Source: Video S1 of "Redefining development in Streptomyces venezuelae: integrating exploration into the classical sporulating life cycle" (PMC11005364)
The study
Streptomyces are filamentous bacteria with a classical life cycle (vegetative mycelium, then aerial hyphae, then spores) and a separately described growth mode called exploration, a vegetative-like spreading over surfaces. The authors test how nutrients, iron and developmental genes affect growth on solid media.

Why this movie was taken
It follows a wild-type colony on MYMG, a classical sporulation medium (malt extract, yeast extract, maltose) supplemented with 2% glycerol. One plate is shown, inoculated with a 10 µl spot of overnight culture on 2% agar. It was imaged on a flatbed photo scanner in a 30°C incubator, with no fluorescent marker; in the paper's plate photos, whitish regions are read as aerial growth. Images were taken every hour, stated as for 410 h; the file has 425 frames, and this mismatch is unexplained. The first frame is labelled Hour 001; the last has no clock. No scale bar; the paper's area measurements take the Petri dish as 10 cm across.

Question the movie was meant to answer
How do the colony's size, outline, surface texture and colour change over time on this medium, and where?

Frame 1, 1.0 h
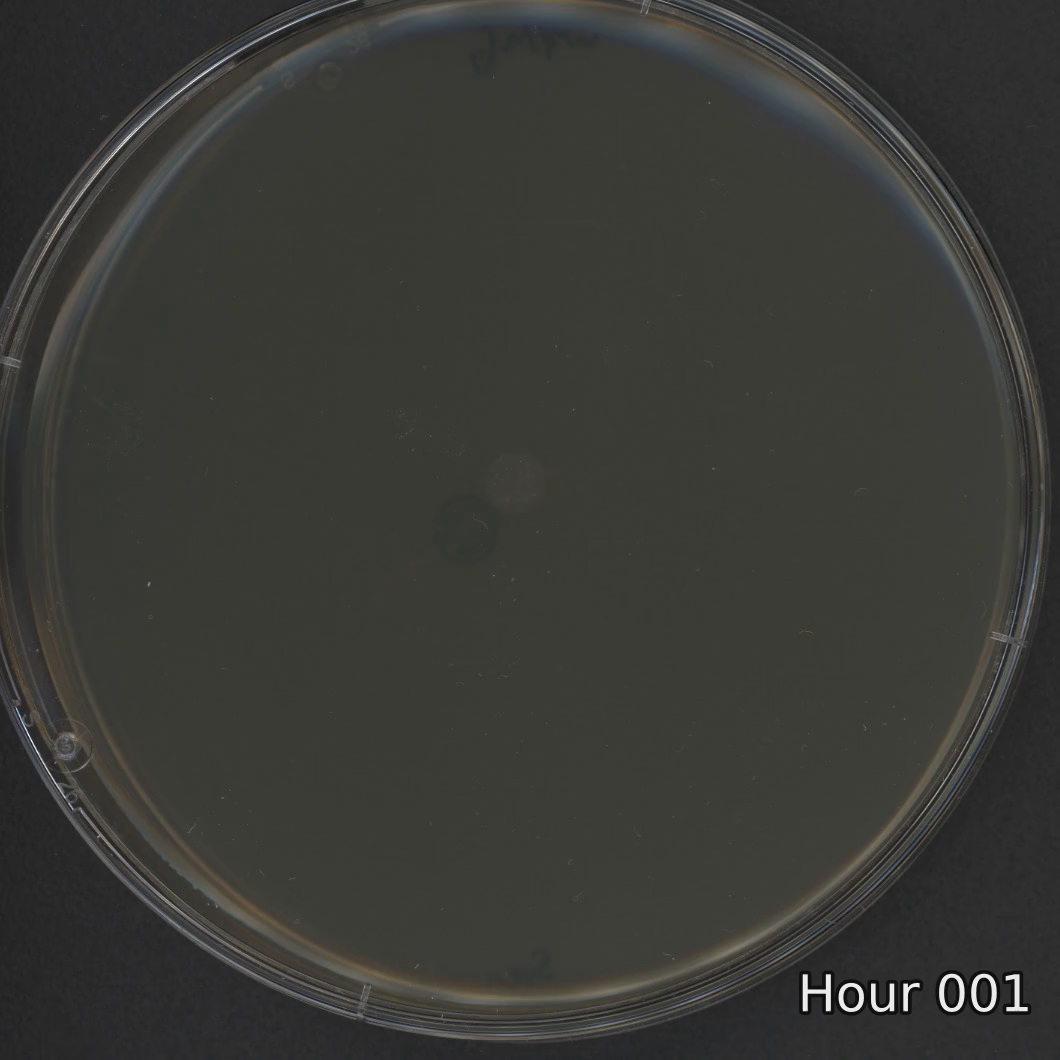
The system is a founding population of *Streptomyces venezuelae*, just placed on agar as an overnight liquid culture, so it probably consists mostly of hyphal fragments. From other work, hyphae extend at their tips, where DivIVA directs wall synthesis, and branch into a vegetative mycelium that feeds on and into the agar. As nutrients run down, Bld regulators and falling c-di-GMP allow aerial hyphae to rise, coated in hydrophobic chaplins and rodlins. Whi regulators then direct FtsZ-based septation into chains of pigmented spores. Exploration instead keeps spreading in a vegetative-like form, without needing those aerial structures.

MYMG adds 2% glycerol to a sporulation medium, so the movie tests whether the colony stays compact and differentiates, keeps spreading, or does both in different regions. Whitening would suggest aerial growth, but at this scale single hyphae and spores cannot be resolved.

At hour 1 the cells form only a thin film, a faint pale disc about 5–6 mm wide, as expected of a 10 µl drop. Its outline is set by the drop, not by growth, and there is no raised texture, whitening or pigment. The cells are probably adjusting to the surface. The similar dark disc beside it is probably a shadow or plate mark, not a second colony.

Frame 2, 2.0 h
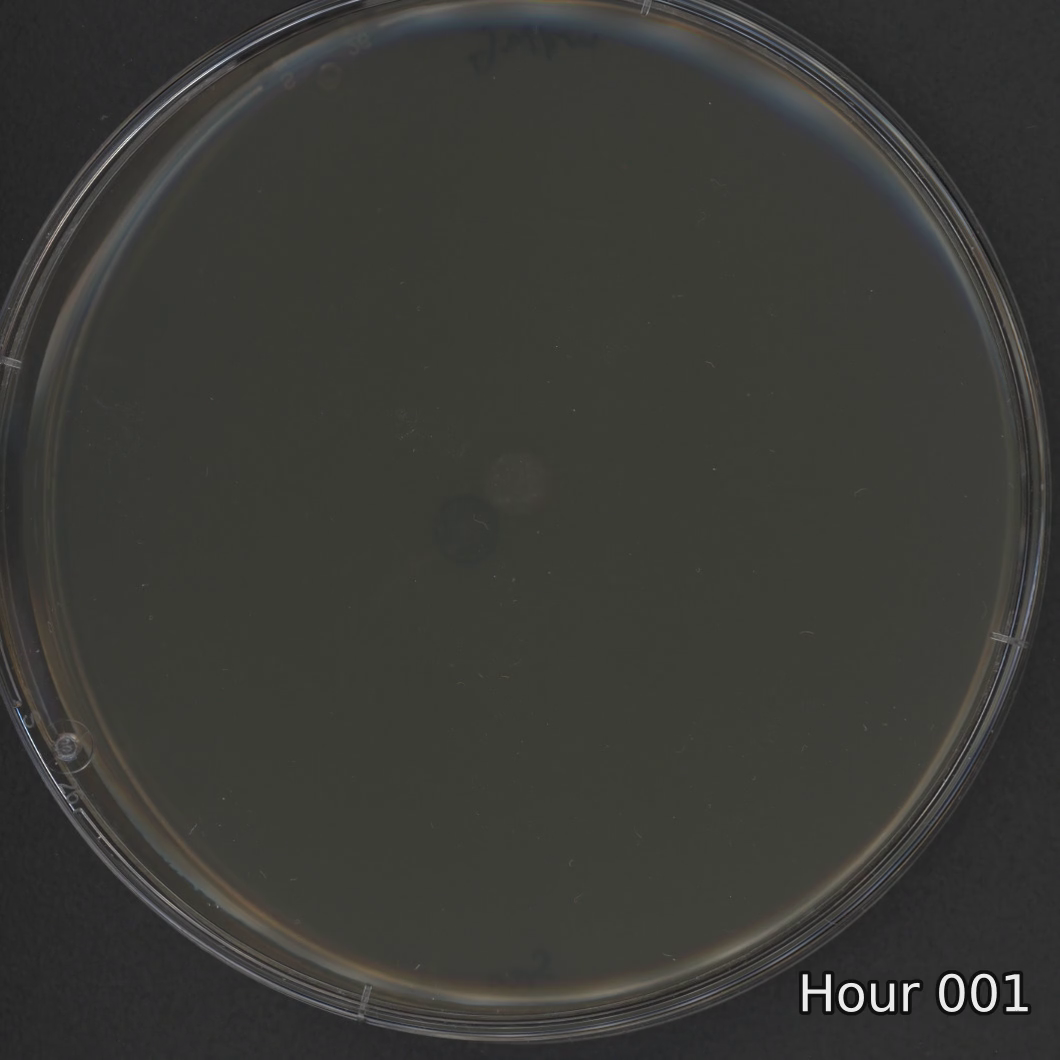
The founding population has not visibly grown: the pale film of cells keeps the drop's size and outline, with no thickening, raised texture, whitening or spread onto the surrounding agar. The stamped clock still reads Hour 001, but images are stated to be hourly, so about one hour of growth has probably passed and the stamp is simply coarse.

An hour of growth by hyphal elongation would be hidden. In other work *Streptomyces* hyphal tips extend at about 0.13 µm per minute, or 8 µm per hour [PMC5207766], while one image point here covers about 90 µm of the plate. The hyphal fragments may therefore already be taking up nutrients and restarting tip growth, or still be in lag; this image cannot tell these apart. The mycelium should become visible only once branching makes it dense enough to scatter more light. The neighbouring dark disc is also unchanged, which fits a shadow or plate mark.

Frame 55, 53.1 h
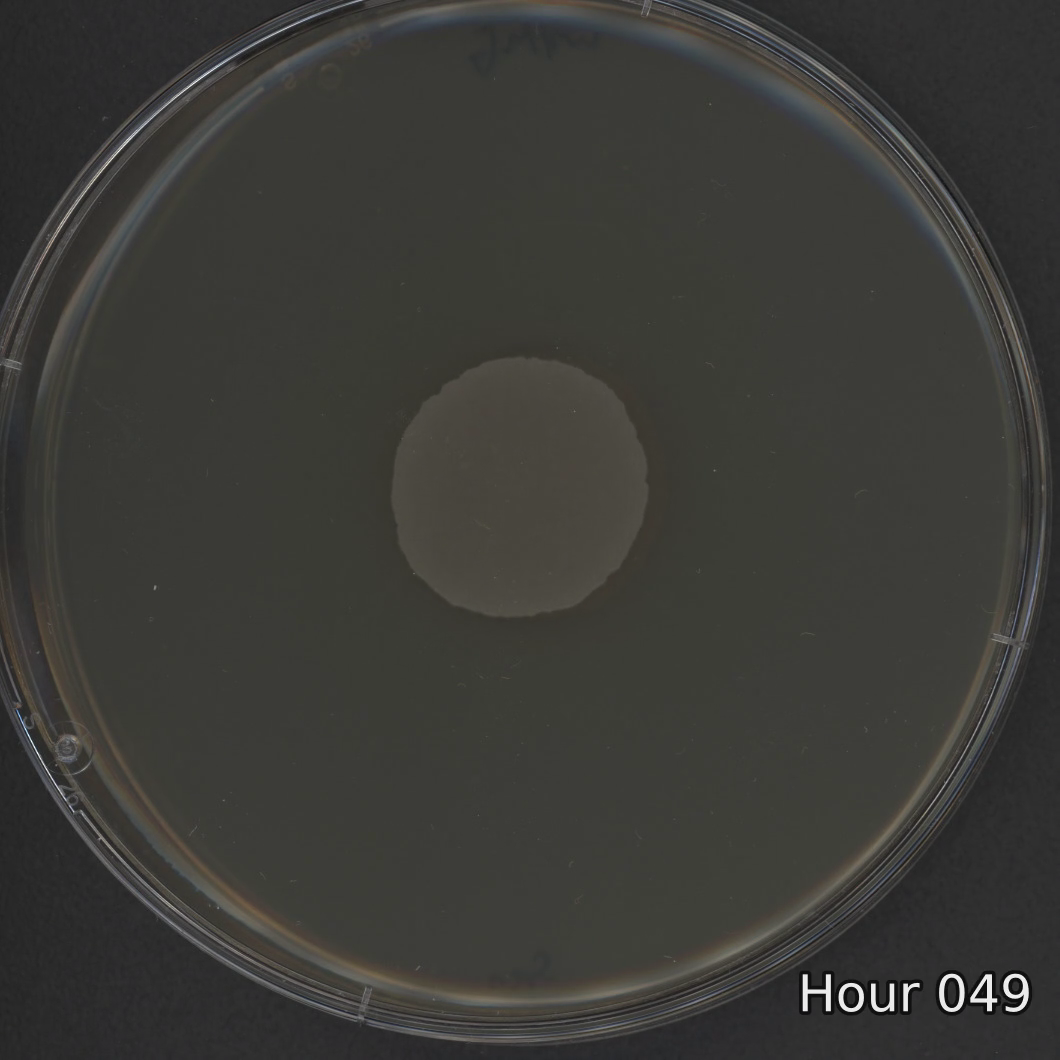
The colony has left its founding footprint and is spreading as a thin, continuous vegetative-looking mycelium. Its diameter rises from about 5.5 mm to 24 mm, and its radius grows faster over time: under 0.1 mm/h at first, about 0.12 mm/h around Hour 20 and 0.25 mm/h lately. The first hours were probably spent rebuilding hyphal density, since the original spot also becomes denser.

That recent pace is about thirty times the tip-extension speed known from other work, and more than twice the roughly 1.5 µm per minute (0.09 mm/h) of *S. venezuelae* explorer cells [PMC5207766]. By speed alone this early spread already looks like exploration rather than ordinary colony growth. Hyphae may be pushed outward by growth behind them, perhaps sliding on a wetted surface; the scan cannot separate these, and it cannot show whether the hyphae branch.

The edge advances nearly equally all round but becomes finely scalloped, so neighbouring sectors probably advance slightly unevenly. The colony stays flat and evenly pale, with no distinct whitening or wrinkling to suggest aerial growth.

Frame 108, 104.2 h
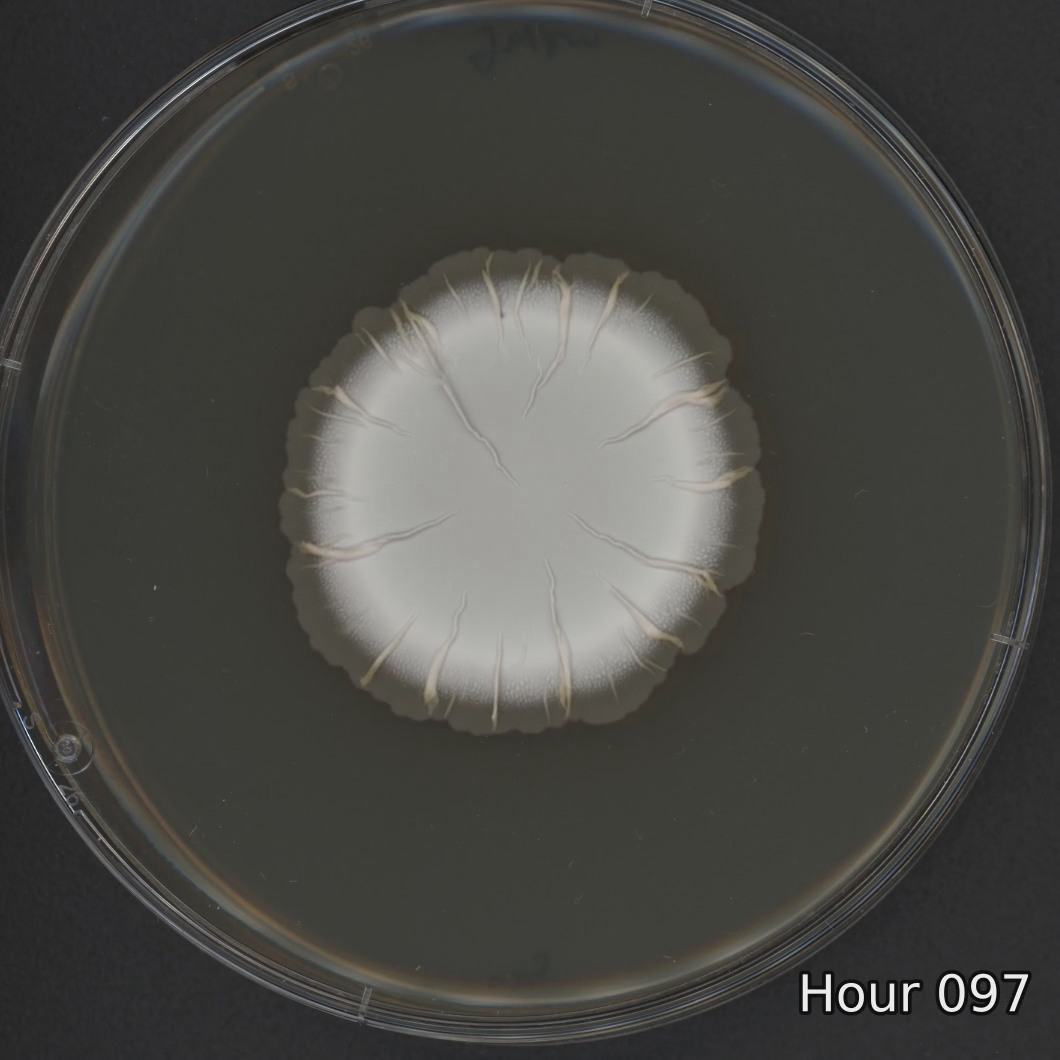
The colony begins to differentiate and, within about half a day, spreads at half its former speed. The vegetative mycelium buckles first: radial folds cross the outer half of the still-bare colony from about Hour 62, lengthen inward and then thicken in place, probably because mycelium growing while stuck to the agar is compressed around its circumference. Whitening, read as aerial growth, follows at about Hour 70-74. It appears almost at once over the central 15-20 mm rather than creeping out from a point, so mycelium of quite different ages seems to respond to one colony-wide state, perhaps nutrient depletion relieving Bld-dependent repression.

The white front then moves outward, about 26 mm across by Hour 83. It slows but still outpaces the edge, narrowing the bare, vegetative-looking rim to 3-4 mm. The newest front is speckled, suggesting that aerial hyphae arise in separate tufts that merge. The centre is now slightly duller than the ring around it, possibly from early spore pigmentation, though the scan cannot confirm spores.

The colony widens from 24 to about 45 mm. Edge speed peaks near 0.3 mm/h at about Hour 65, drops to about 0.13 by Hour 82 and recovers only to about 0.16. The timing fits resources shifting into aerial growth, though one depletion signal could cause both. Many folds reach the deepening lobes of the edge, and their outer crests whiten late.

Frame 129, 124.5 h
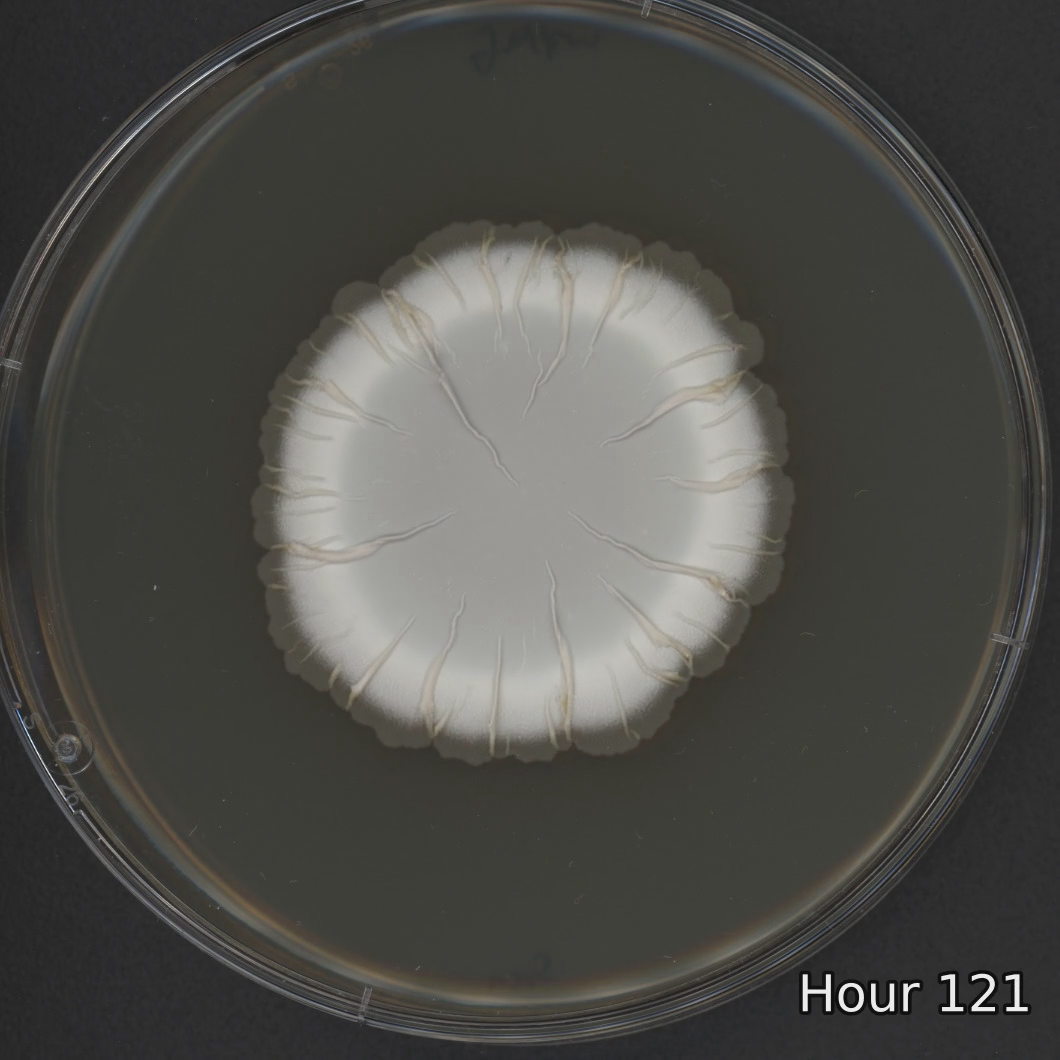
The colony now looks like three concentric developmental zones: a vegetative-looking rim, a bright aerial ring and a duller, probably sporulating interior. The rim's edge still spreads, from about 45 to 50 mm across, but slows to roughly 0.12 mm/h. The aerial front advances faster, near 0.17 mm/h, so the bare rim narrows to about 2 mm. Its speckles also merge into a smoother margin, as if tufts now arise closer together.

The dull interior, only faint before, becomes a sharply bounded grey disc that widens from about 29 to 33 mm, ever more slowly. Its mycelium whitened roughly 20-30 h earlier, long enough for Whi-dependent septation and spore maturation. *S. venezuelae* spores are grey-green, so pigment is likely, though ageing or collapsing hyphae could also dull the surface. The disc's border now lies almost exactly where the whole colony's edge stood at about Hour 73, when whitening began and fast spread ended. It may therefore mark mycelium laid down under those earlier conditions, not just mycelium of a certain age.

Old folds keep their inner ends, while new short ones appear in the outer ring, supporting buckling of still-growing, anchored mycelium. The crests of many large folds stay cream, so aerial growth there still lags behind the flat areas between them.

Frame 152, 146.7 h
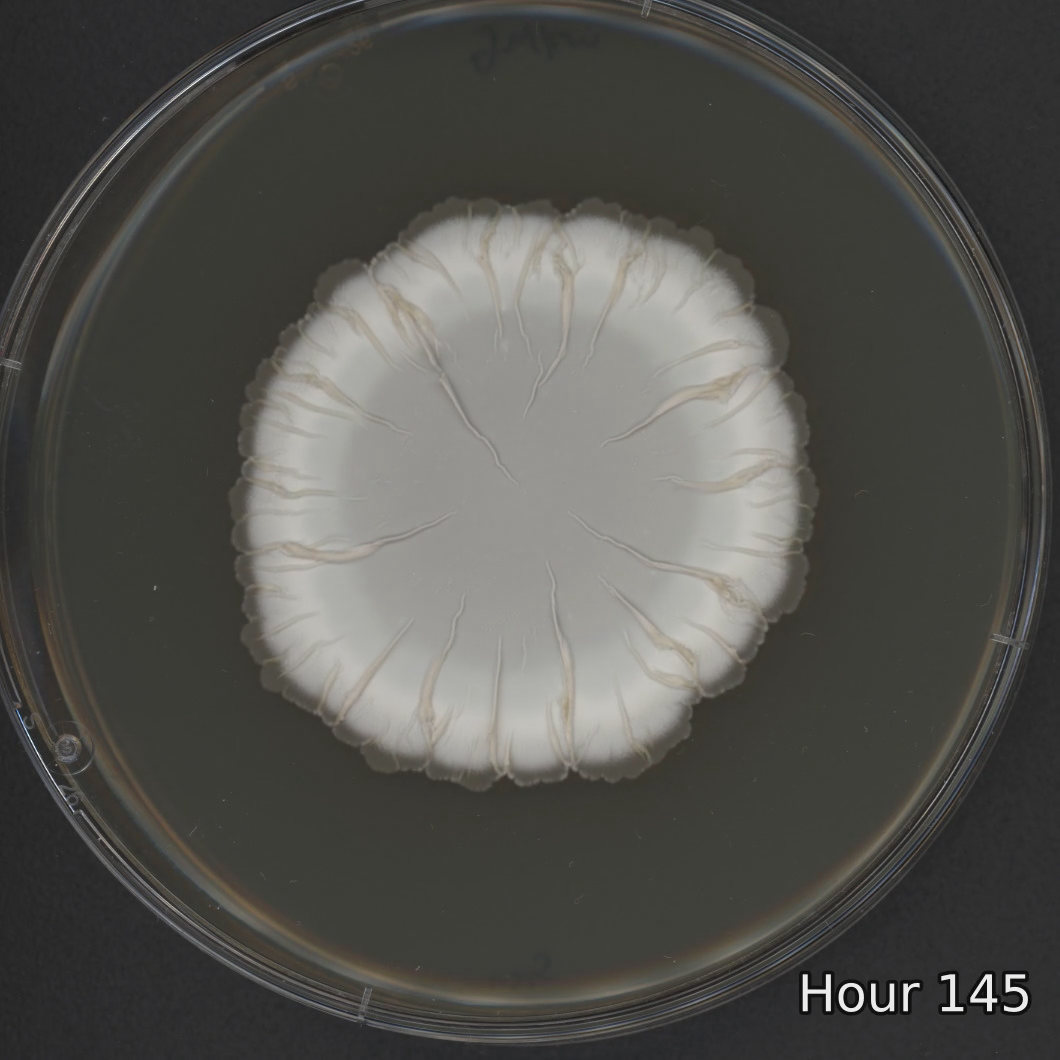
The colony keeps spreading and maturing outward, but both of its advancing fronts are losing speed. The vegetative-looking edge extends the diameter from about 50 to 54-55 mm, now at roughly 0.10 mm/h. The aerial front slows to about 0.12-0.13 mm/h and leaves a bare rim averaging 1.5-2 mm. Nutrient depletion or inhibitory products diffusing ahead could slow both, and the scan cannot separate them. The rim is much narrower in some sectors than in others, so differentiation probably tracks local conditions as well as age.

The interior now shows two tones. Neutral grey fills the disc, whose border has stopped at about 33 mm, while a paler grey-green band forms beyond it in mycelium that was bright white. The band's dimming fits spore pigmentation spreading outward behind aerial growth, and makes simple central collapse less likely. But the band does not become the disc's neutral grey, so the two regions probably differ in more than age; spores remain unresolved.

The large folds keep their inner ends in place, so the older mycelium stays anchored while the outer ring continues to fold. Many large crests there remain cream.

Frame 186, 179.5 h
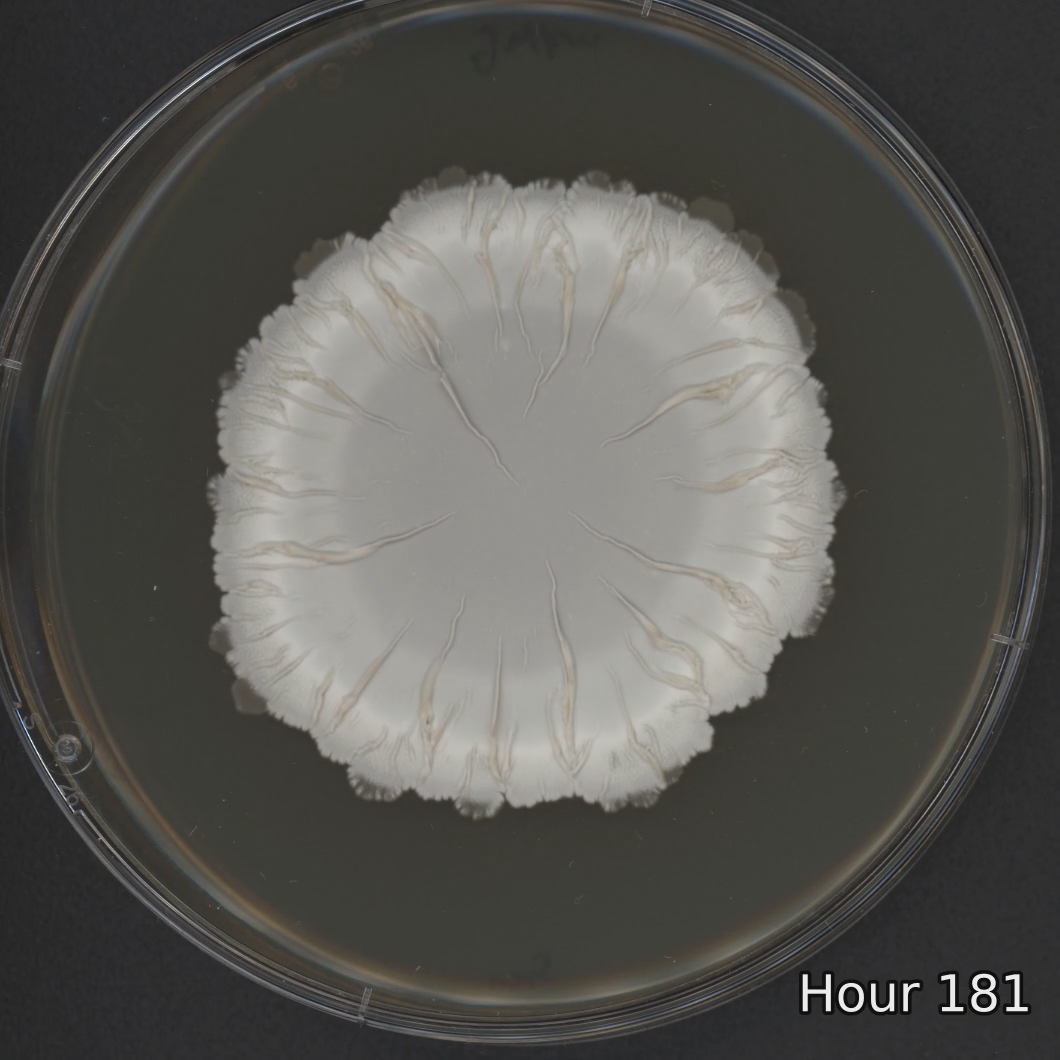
The colony is still spreading, but aerial development has now caught up with most of its vegetative front. Its diameter rises from about 55 to 59-60 mm, with the edge slowing to roughly 0.07 mm/h, while whitening advances near 0.1 mm/h. The continuous bare rim therefore breaks into scattered lobes, many crossed by radial white streaks, as if aerial hyphae rise along certain hyphal tracts first. Nutrient depletion probably now reaches the front itself, though local moisture or diffusible signals could explain why some lobes lag.

Newly whitened mycelium is rougher, finely folded and duller than the bright ring inside it, perhaps because its aerial cover is sparser. Old folds stay anchored.

The pale grey-green band widens a little, but the neutral grey disc stays at 33-34 mm, although mycelium just outside it has been white for some 80 h. Maturation is therefore not following the aerial front at a fixed delay. The border behaves as a lasting mark, which fits different conditions when the mycelium inside it formed.

